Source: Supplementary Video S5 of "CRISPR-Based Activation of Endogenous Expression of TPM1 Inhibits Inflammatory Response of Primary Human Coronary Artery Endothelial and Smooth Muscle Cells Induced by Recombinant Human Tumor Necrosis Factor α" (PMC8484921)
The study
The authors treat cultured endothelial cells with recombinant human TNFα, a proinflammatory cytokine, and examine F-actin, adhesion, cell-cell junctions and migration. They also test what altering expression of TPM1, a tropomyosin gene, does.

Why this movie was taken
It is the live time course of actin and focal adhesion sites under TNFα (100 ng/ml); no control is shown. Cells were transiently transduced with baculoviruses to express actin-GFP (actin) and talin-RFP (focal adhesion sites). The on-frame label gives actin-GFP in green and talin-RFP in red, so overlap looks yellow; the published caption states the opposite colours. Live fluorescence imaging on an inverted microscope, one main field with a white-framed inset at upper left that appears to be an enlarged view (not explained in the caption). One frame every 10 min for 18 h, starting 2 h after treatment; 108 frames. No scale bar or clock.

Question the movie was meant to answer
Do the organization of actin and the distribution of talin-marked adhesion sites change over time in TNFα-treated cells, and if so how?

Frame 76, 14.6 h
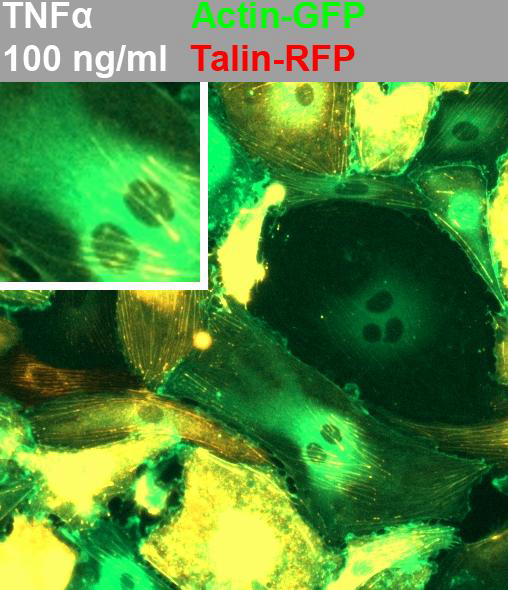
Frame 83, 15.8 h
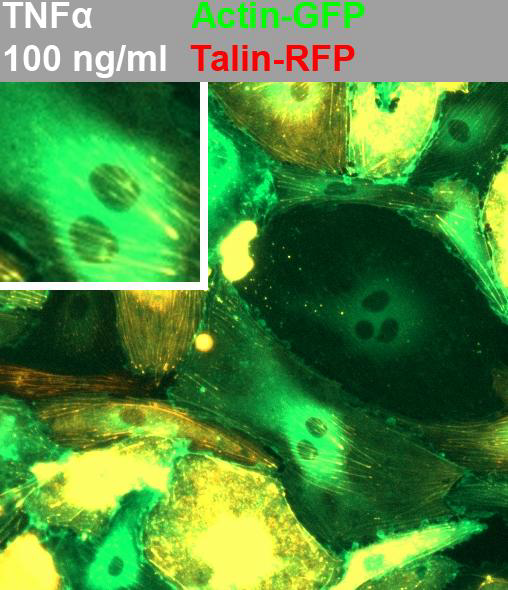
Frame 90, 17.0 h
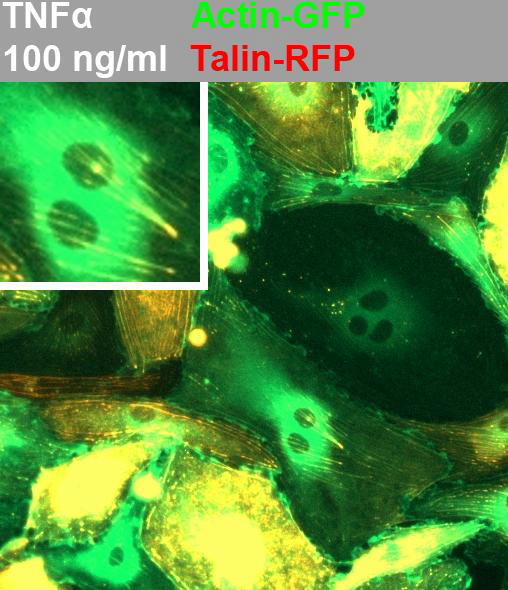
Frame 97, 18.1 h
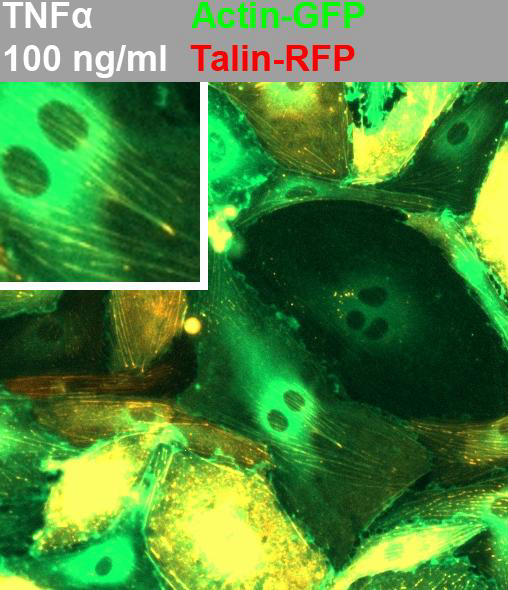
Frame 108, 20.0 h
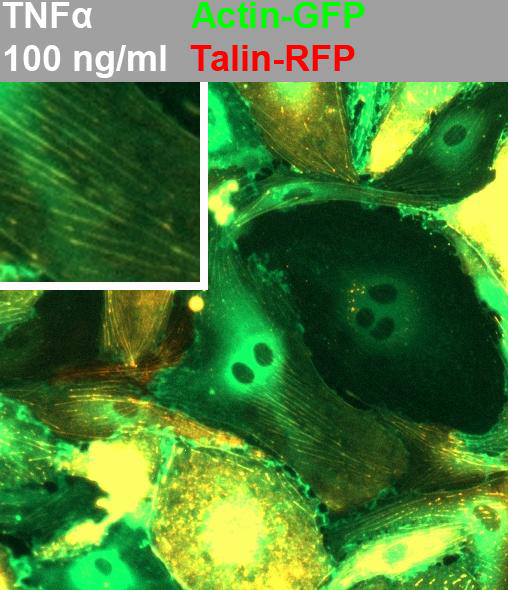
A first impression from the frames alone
Puncta carrying both markers enter at the cell facing a collapsing neighbour, move inward and cluster on one side of its nuclei. Seen: puncta appear at the adjoining edge at about 14.8 h, spread across this otherwise dim cell, and gather beside its nuclei from about 16.6 h, where they remain to 20.0 h. Established: endosomes and phagosomes are carried toward the cell centre on microtubules. Inference: endothelial uptake of debris, torn adhesions or migrasome-like remnants from a failing neighbour. Cytoskeletal proteins, including an adhesion protein, would then be transferred between cells, which could also be misread as the recipient's own expression.

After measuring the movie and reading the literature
Fragments of a collapsing cell gather in neighbour
In one pair of endothelial cells, a bright cell suddenly shrinks, leaves about a dozen bright specks along the rim of the dim cell beside it, and over about two hours many of these specks move towards that cell's nuclei and stay on one side of them.

This is one event in one cell pair. Three tests that the uptake claim needs cannot be run on this movie: depth, a lysosome or membrane marker, and a donor-only label. There is also no untreated control.

What is seen is clear. A dim endothelial cell with three nuclei lies beside a cell bright enough to saturate both channels. Between 14.4 and 15.3 h of TNFα the bright cell shrinks to a third of its area. In the same frames strands and specks appear along the shared border. Within an hour about a dozen specks sit in the dim cell's margin, almost all just outside ground the bright cell had covered, though masking near the bright cell favours that result. It suggests torn tips of interlocking fingers or retraction fibres rather than debris left underneath.

The specks then move inward: of 18 tracks starting far from the nuclei, 14 went inward and 2 outward. West of the nuclei the count within 50 px rose from none to 7.5 on average, with at most one on the east side. A separate measure that does not depend on spot detection agrees: red at the cluster site rose from 2.5 to about 35, against 2.2 to about 5 at the mirror site. Late on, cluster and nuclei shift together.

Several results narrow the reading. Talin gain is shown; actin cargo is not, because the actin-weighted blue signal barely rises. Some specks existed earlier. At the upper-right border another dim cell acquired specks without any collapse, and they did not gather beside its nucleus; specks on the east rim of the trinucleate cell did not gather either. So gathering was seen at one of three borders inspected, and collapse is not required for deposition. Videos 6 and 7 offer no comparable case.

Donor-derived remnants are likely. Whether they went inside is open: material on the upper surface can be carried rearward, and the paper's Figure 5H shows a body on top of a cell.

The paper uses this movie for retraction fibres and migrasome release and says released migrasomes remain at contacts or float. I found no mention of uptake or movement to nuclei. The nearest opened work shows endothelial cells taking junctional and cytosolic material from living neighbours (PMC3946293); engulfment of dead endothelial cells and uptake of migrasomes are also known. What remains new is a single talin-marked burst timed to collapse and followed to the nuclei. Its main use is as a caution that perinuclear talin specks may come from a neighbour.

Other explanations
1. Surface transport by rearward flow on the dorsal membrane, about 30%. For: slow, mostly one-way motion; moving with the nuclei would also occur on the surface; the paper's Figure 5H front view shows a body standing on top of a cell, and Figure 10 draws migrasomes on top of the neighbour. Against: tight one-sided cluster after arrival; not decisive.
2. Overgrowth of remnants left on the dish under the donor, about 10% as main route. Against: early puncta lie outside the old footprint (with masking bias) and substrate-bound remnants should not move inward.
3. The recipient's own endosomes or talin aggregates, about 10%. For: some puncta pre-exist. Against: abrupt onset, one side only, recipient red near zero (2.2-2.5 units).
4. Glare, floating particles or codec artefact, below 5%. Puncta track, persist and follow the nuclei.
The movie cannot separate trans-endocytosis of junction fragments, migrasome uptake and debris phagocytosis.

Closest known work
Nearest: PMC3946293 (opened, keyword passages). HUVECs take VE-cadherin junction complexes with cytosolic content (EGFP, siRNA) from living neighbours, driven by actomyosin and Rac1. Same: endothelial-to-endothelial transfer at a shared edge. Differs: not tied to donor collapse and no talin cargo in the passages read. Left as new: one talin-marked burst timed to a neighbour's collapse, followed to a perinuclear cluster.
PMC9023195 (opened, passages): review; migrasomes left by one cell can be taken up by surrounding cells; cites the source paper.
PMC6695441 (opened, passages): HUVECs engulf dead HUVECs (5.1% cell-in-cell against 0.3%). Differs: whole cells.
PMC10240829 (opened, passages): aortic endothelial cells engulf apoptotic Jurkat cells or debris, degrading them within an hour. Differs: other prey; here signal lasts about 3 h.
PMC7617726 (abstract only): migrasomes taken up by recipients.

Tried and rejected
First cell mask leaked and counted edges (discarded); one script returned nothing; automatic nuclear centring failed in many frames (discarded), replaced by hand-set centres and later by template tracking (lowest match 0.976). G/R in the cluster falls 0.96 to 0.87, uninterpretable because of luma spill. A second collapse, lower left at f74-78, is surrounded by cells too bright to show puncta. Upper-right and east borders gain puncta without gathering (judged by eye apart from the east counts). Upper-left neighbour shows a few red specks at f77-79, not followed.

